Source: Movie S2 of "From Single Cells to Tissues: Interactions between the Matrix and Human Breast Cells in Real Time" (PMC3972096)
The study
The authors seed single cells of the normal human breast epithelial line MCF10A in 3D gels of type I collagen (1 mg/ml) with 0%, 5% or 50% Matrigel (reconstituted basement membrane). They film the cells for five days and measure epithelial shape, collagen fibre organisation and gel stiffness to ask how the matrix relates to the shape of the multicellular structures.

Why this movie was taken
It is the time-lapse example for the 0% Matrigel (collagen-only) gel; a companion movie shows 50% Matrigel. Single panel. Grey is brightfield, focus-stacked from a confocal z-series, showing the cells. Green is label-free confocal reflection (488 nm laser) from a single plane, showing collagen fibres; no fluorescent marker is used. 40x water-immersion objective. One frame per hour over about 5 days; the file repeats frames (900 in total, about 134 distinct). No clock or scale bar is visible in the two frames checked.

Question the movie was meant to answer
In a collagen-only gel, how do the shape and position of the cells and the surrounding collagen fibres change over five days, and where?

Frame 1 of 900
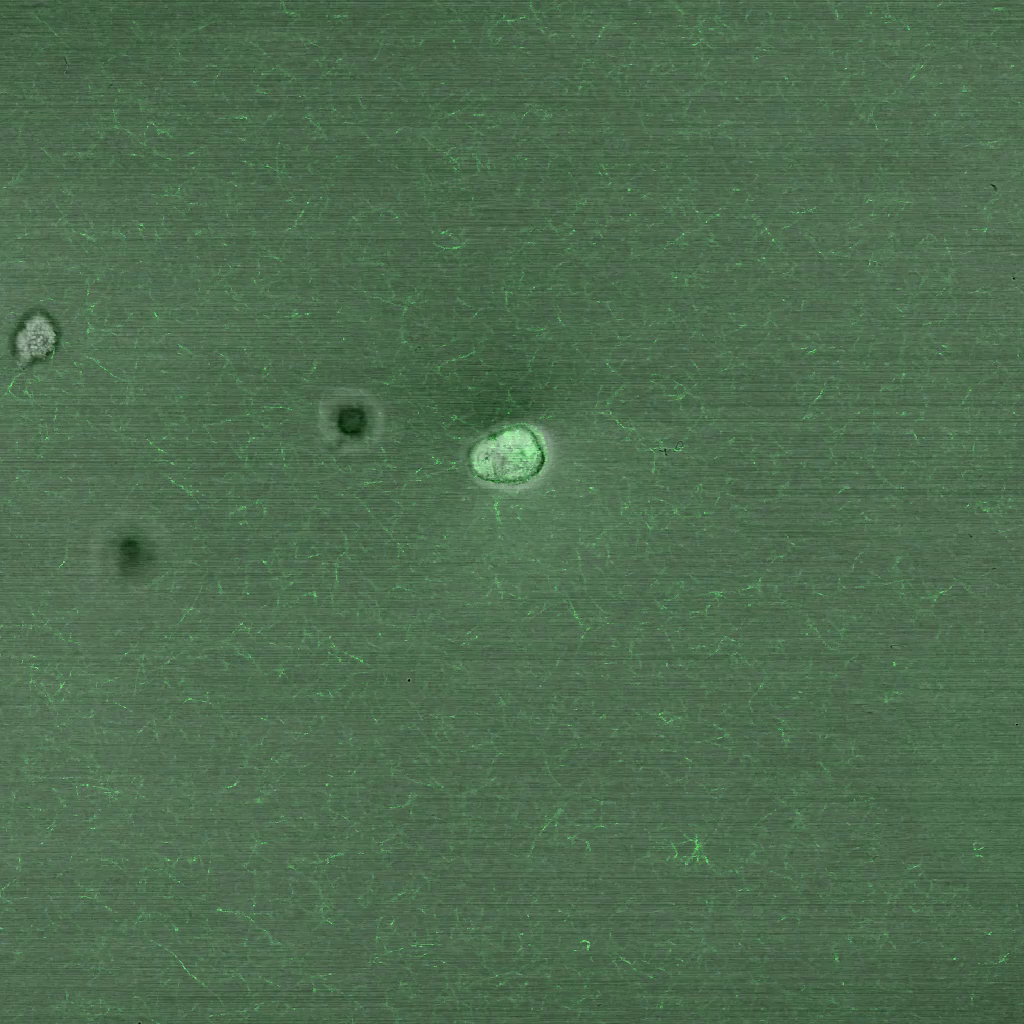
Normal human breast epithelial cells (MCF10A) sit singly in a gel of pure type I collagen, the fibrous protein of the breast stroma. In the gland, epithelium rests on a laminin-rich basement membrane, which cells read through integrins such as α6β4 to set polarity and form rounded acini. That cue was not supplied here, so the cells must rely mainly on collagen-binding integrins such as α2β1, which couple fibrils to contractile actomyosin, plus any matrix they secrete themselves. In other work, epithelial cells in collagen pull fibres into aligned bundles and grow into elongated or branched structures; this movie tests whether, and where, that happens.

At the start, cell and matrix seem hardly engaged. The central cell is a compact, smooth-edged ovoid with no clear protrusions; its slight lobing could mean two closely apposed cells. The cell near the edge is more irregular, with a possible short extension beside a fibre. Two blurred dark bodies are probably cells at other depths. The collagen forms a sparse mesh of short fibrils in mixed directions, with no obvious alignment or densification around the central cell, so little traction has yet been recorded in the gel. The reflection inside that cell probably comes from its own scattering organelles and membranes, not collagen.

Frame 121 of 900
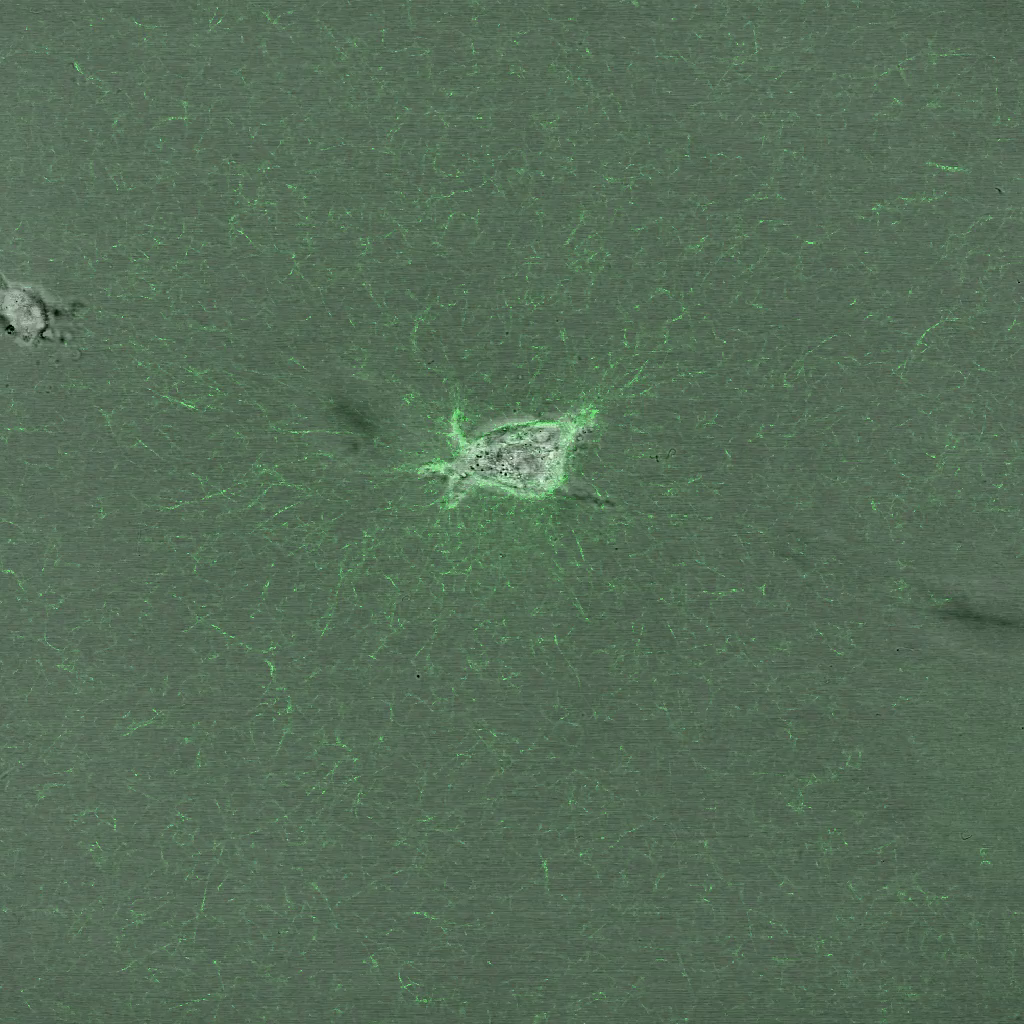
The central cell has gripped the collagen and is now pulling on it. Over eight recorded images (about 8-16 hours if images are one to two hours apart) it stayed compact but became angular, then put out a small protrusion with bright collagen at its tip. That side became ruffled, and while the cell was still compact its rim grew two to three times richer in fibrous reflection than the distant gel. Only in the last image did the cell turn spindle-like, with several protrusions at opposite ends. Fibres now point radially at it out to about three starting cell lengths, whereas the mesh began without direction. Gathering matrix before elongating suggests integrin adhesions transmitting actomyosin tension, with aligned fibres probably then giving protrusions firmer tracks. The reflection plane shifted before the last image, so the radial field may have built up more gradually than it appears; secreted matrix might contribute.

The edge cell also became ruffled. One out-of-focus cell elongated and apparently crossed the field, while its neighbour elongated but stayed near the central cell, so the cells differ in motility. The central cell shows no clear division.

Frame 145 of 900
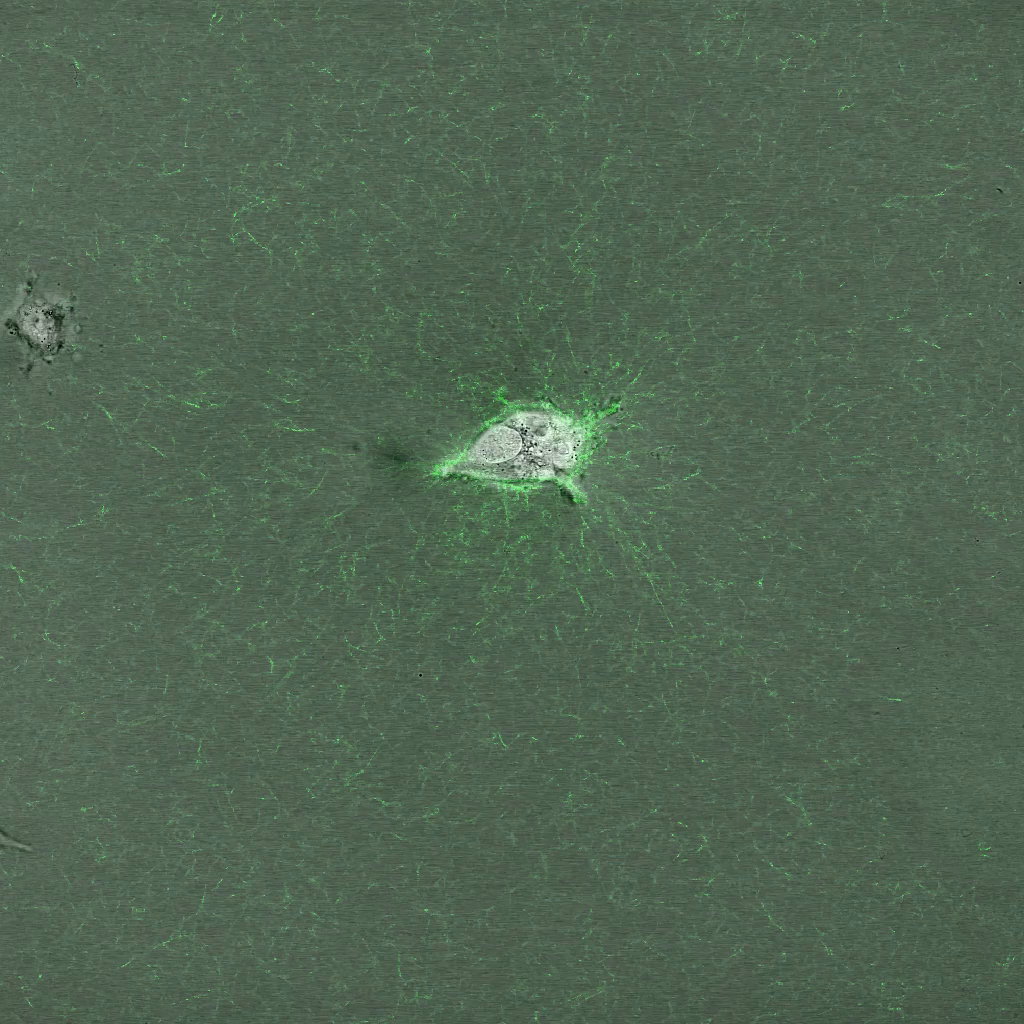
The central cell has consolidated its grip, trading several small anchors for fewer, stronger ones. Within a single imaging interval (about one to two hours), the three-pronged end merged into one tapered tip. At the opposite end, one protrusion persists, and a thin, blurred process has given way to a short, stout one. New straight fibres fan out beyond it, while radial order beyond the tapered end looks weaker, so traction has probably shifted with the anchors. The distant fibres match those of the previous image, so the same layer of gel is being seen and the local change is more likely real. Collagen now rims most of the cell, consistent with fibrils being reeled in.

A smooth, finely granular oval, probably the nucleus, is now distinct near the tapered end, beside clustered vesicles. A rounder outline opposite could be a second nucleus or a vacuole, so the cell number remains unsettled.

The edge cell moved slightly inward and spread short protrusions all around, without comparable radial collagen. The distant out-of-focus cell has left view, and the tip of another cell's process has just entered at the near edge.

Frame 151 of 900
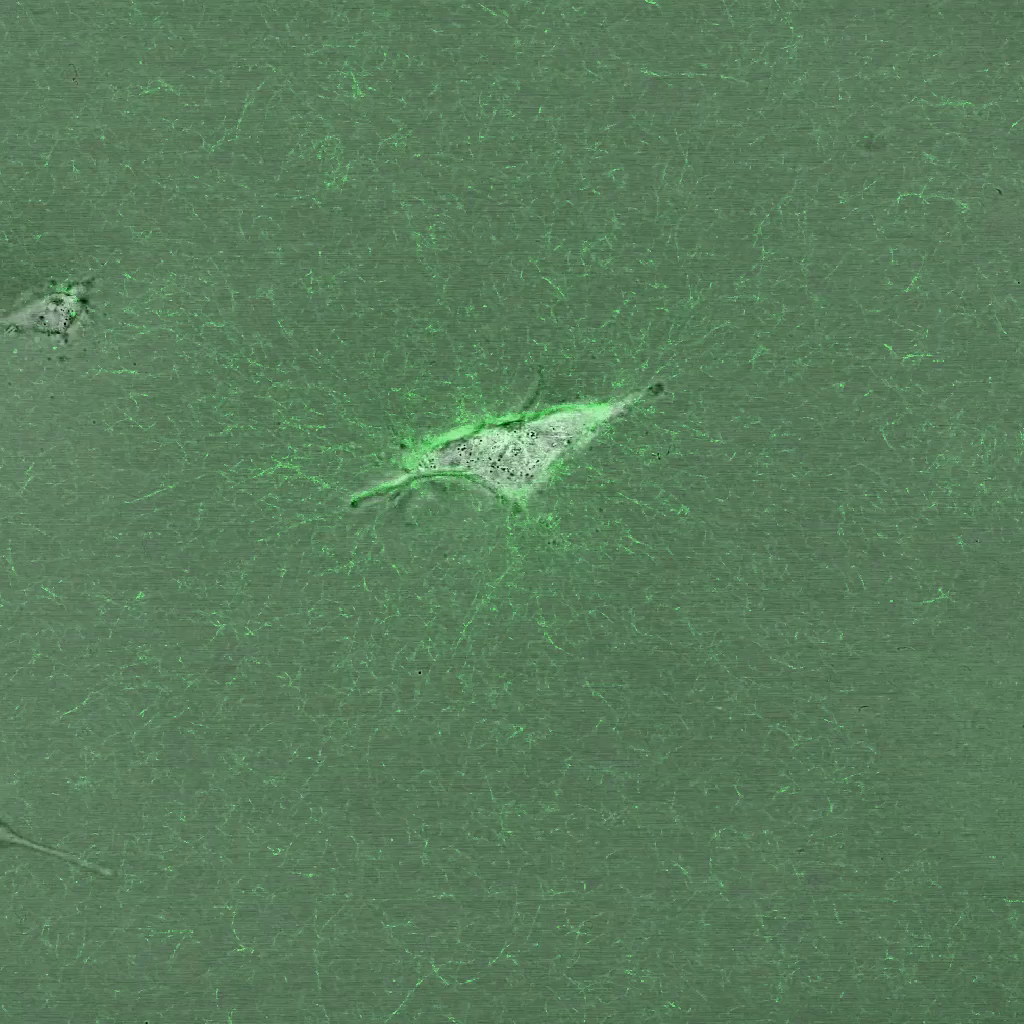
The central cell has stretched into a strongly bipolar shape within one imaging interval (about one to two hours). Its tip-to-tip span grew by about half: the tapered end became a long, thin protrusion that advanced by nearly a starting cell length, and the opposite end drew out to a point. The stout lower process gave way to a broad corner. The inward-curved edge between that corner and the long protrusion suggests actomyosin tension strung between adhesions.

Collagen lines one flank and the long protrusion, and fibres now converge on that end, where radial order had looked weaker. Adhesions have probably engaged there, with aligned fibrils perhaps guiding extension. The distant fibres no longer match the previous image, so a different layer of gel is in the reflection plane and the apparent remodelling may be exaggerated; the cell's own stretch does not depend on that plane.

Vesicles now scatter through the body and the nuclear outline is lost, probably from flattening or focus; without rounding, mitosis is unlikely.

The edge cell has polarized, with collagen at its inner end, and the other cell's process now reaches further into view.

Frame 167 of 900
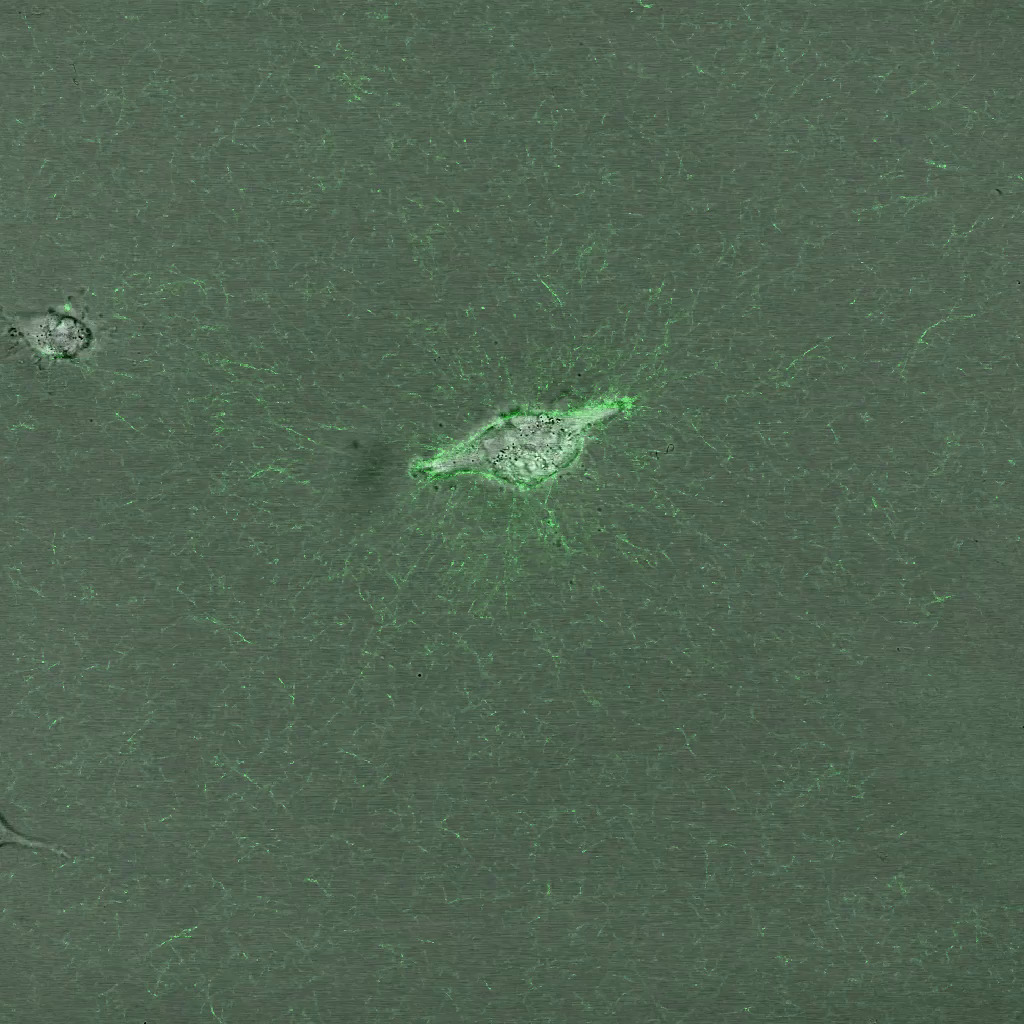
The central cell has pulled its ends back in but kept its bipolar axis, so the previous stretch was a reversible extension. Within one imaging interval (about one to two hours), its tip-to-tip span shortened by about a quarter. Most of this came from the long thin protrusion, which withdrew by roughly three quarters of a starting cell length, while the opposite tip retreated only slightly and the broad corner rounded off. Both remaining arms are short and stout, with reflective collagen at their tips, so actomyosin contraction probably drew one end in after its distal adhesions let go, while the other end largely held. Fine fibres still radiate from the flanks, showing persistent tension or lasting realignment; overall dimming prevents judging whether collagen was lost.

The body is thicker-looking and internal outlines have returned, supporting flattening or focus as the reason the nucleus vanished. Cell number remains unresolved.

The edge cell also rounded, with small beads around it that could be retraction remnants or blebs, and the distant process shortened. Three separate cells retracting together hints at a shared disturbance of the culture, though coincidence is possible.

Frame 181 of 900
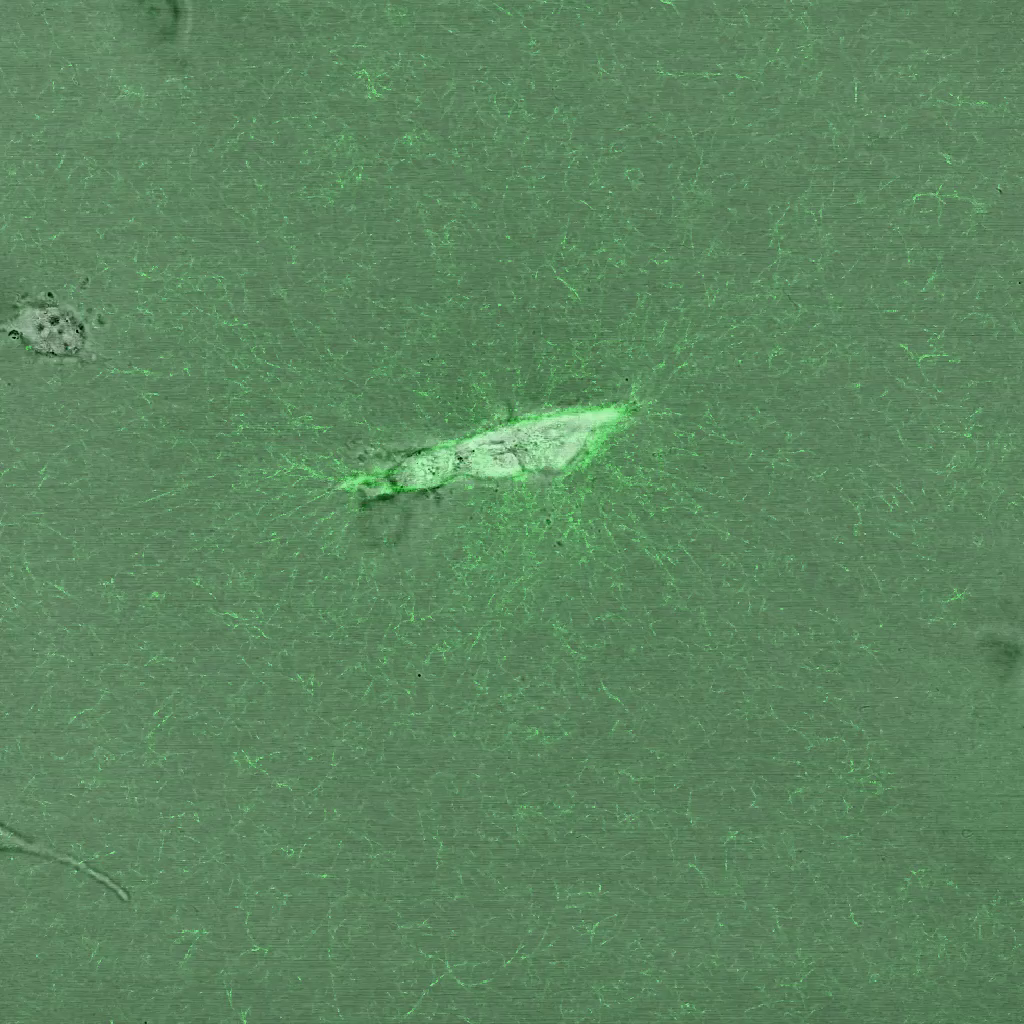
The central structure has lunged toward the edge cell, moving its body as well as lengthening. Within one imaging interval (about one to two hours) it lengthened by about a quarter to a third: the tip nearer the edge cell advanced by about one starting cell length, the body followed by roughly half of one, and the opposite end drew in somewhat. A small stage shift hides this in the raw view, where the rear looks fixed. The front probably protruded and gripped while the rear yielded, as in a step of migration. Collagen supports this, because fibres now converge on the advancing tip, where little order was visible before. Denser matrix also flanks the broad end, although brighter imaging inflates that impression.

The body now has a constricted lobe toward the advancing tip and internal boundaries, making two or more cells in a row more likely. They could be daughters of an unrecorded division, or the blurred neighbour that lay beside this tip may have joined; a blurred round body still lies there. Folds or nuclei within one cell remain possible.

The distant process also regrew, so its retraction was temporary. The edge cell instead looks flatter, with several dark vacuole-like spots and no clear re-extension, suggesting slower recovery or stress.

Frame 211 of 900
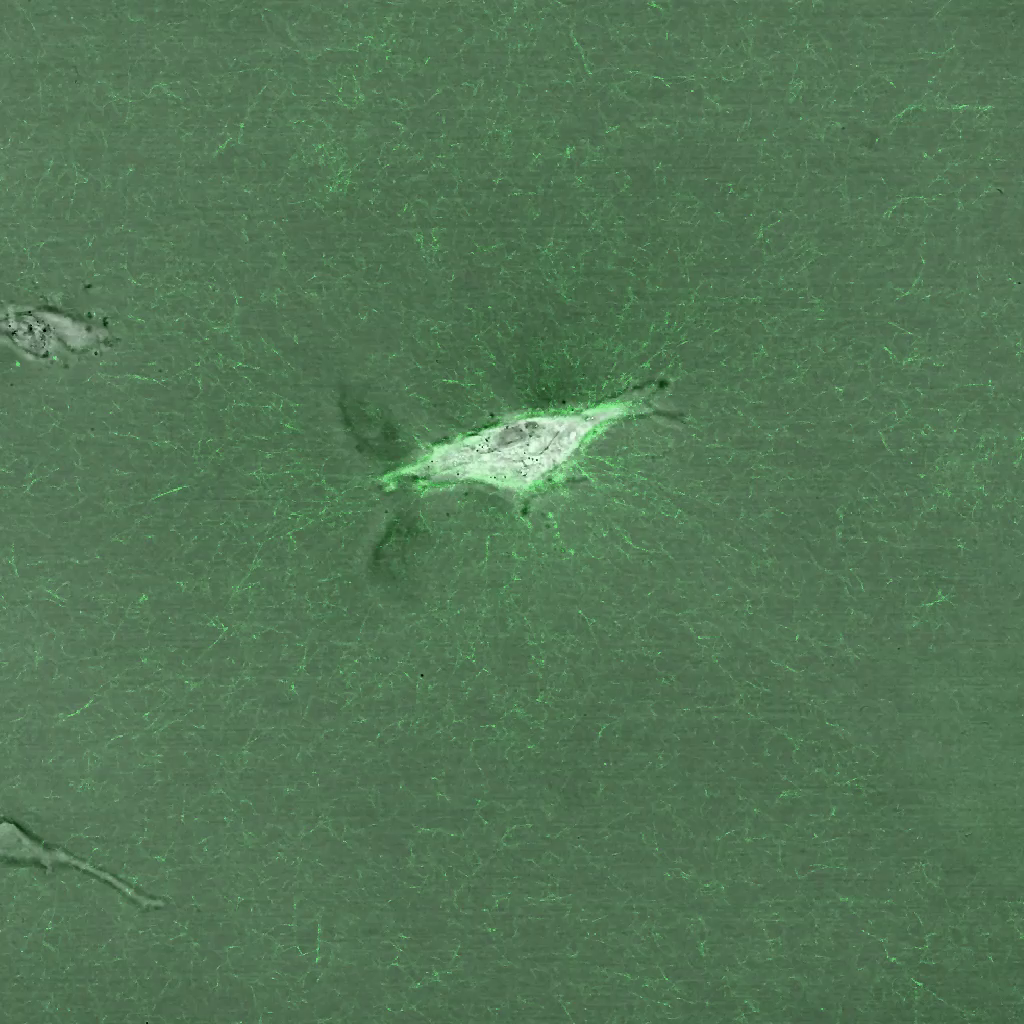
The central structure has reversed its lunge: it contracted, then extended away from the edge cell. Over two imaging intervals (about 2-4 hours), it first shortened by about a fifth as the leading tip withdrew by half a starting cell length and the rear drew in little or not at all. It then regained its length almost entirely through a new forked protrusion at the far end, while the end that led before stayed back as a narrow tail. The body has moved back by about half a starting cell length, to roughly where it lay before the lunge, so its anchoring and protruding ends swap roles around a home position, probably as adhesions and Rac/Rho activity are rebalanced. In human mammary organoids in collagen, similar back-and-forth motion builds tension that permanently reorganises the matrix [PMC8115695].

Collagen still caps the retracted tip, so that end probably stayed attached and hauled fibrils inward. Fibres also radiate from the new leading end and a lower corner, although dimmer imaging hides their density.

While contracted, the structure showed two or more rounded compartments, favouring several cells; these have since blended into one spindle, leaving the number unsettled. Blurred bodies, probably cells, flank the tail.

The edge cell has elongated again, so its rounding was reversible despite persistent dark spots. The lower cell's process has lengthened as its body enters view.

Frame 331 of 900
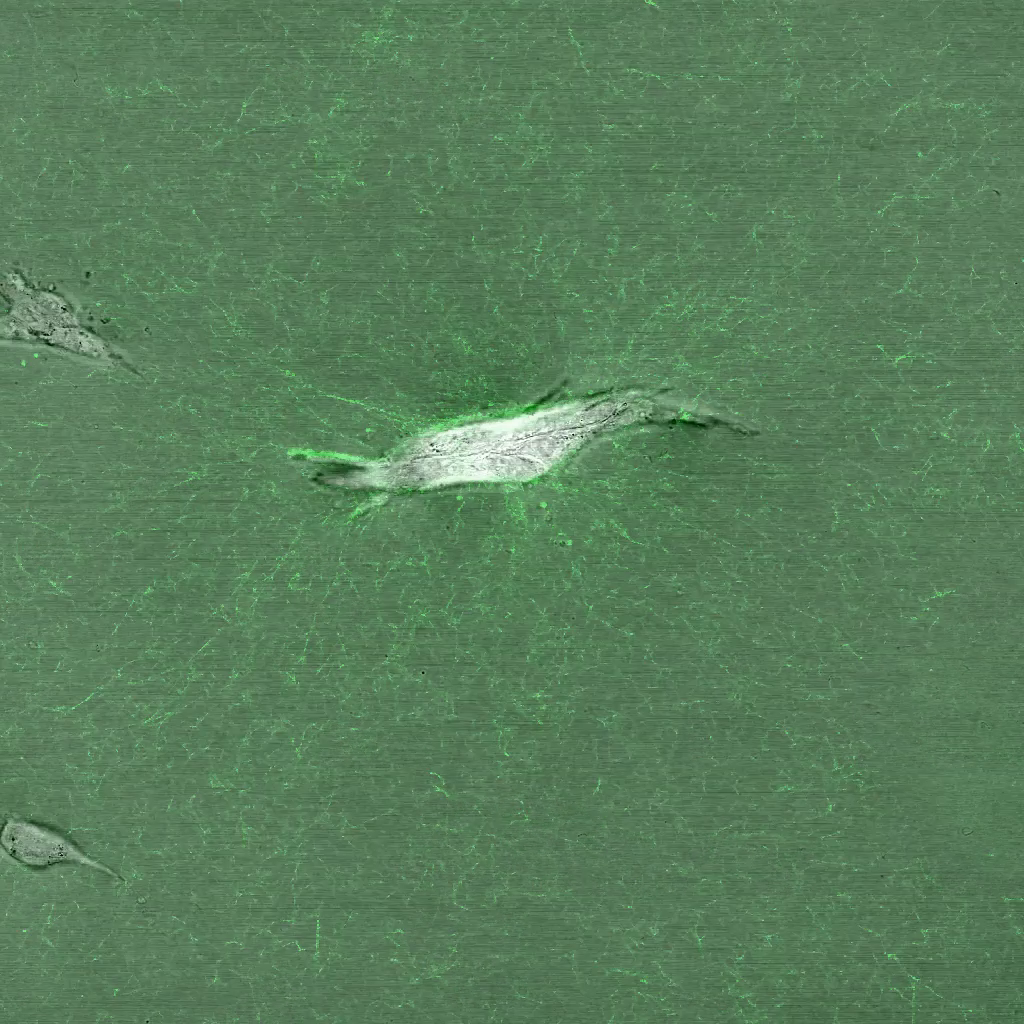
The central structure is growing into a longer, probably multicellular cord that keeps its axis. Over eight imaging intervals (about 8-16 hours), its projected area grew by roughly a third and its tip-to-tip span by about half or slightly more, much of it in the last interval. Early on, two rounded compartments lay side by side in its middle; they soon flattened, and long internal lines now run lengthwise. Division followed by daughters elongating together is plausible, but mitosis was not captured, and the lines could be folds.

Collagen stayed radial while a lower spur formed and later withdrew, so the tension field outlasted individual anchors. The tail end now forks, with a dense collagen bundle along one prong. At the opposite end, a thin protrusion bends away from the earlier fibre track, so alignment does not rigidly dictate direction.

The blurred bodies beside the tail did not stay, which weakens the idea that a neighbour had joined. The edge cell has become a multicellular structure: just before this frame it rounded up into about three bodies separated by sharp borders, then re-elongated, and it now has a thin process toward the cord. Rounding inside a spindle is therefore reversible and can expose cell borders that stretching hides. The lower cell's process shortened with little net advance.

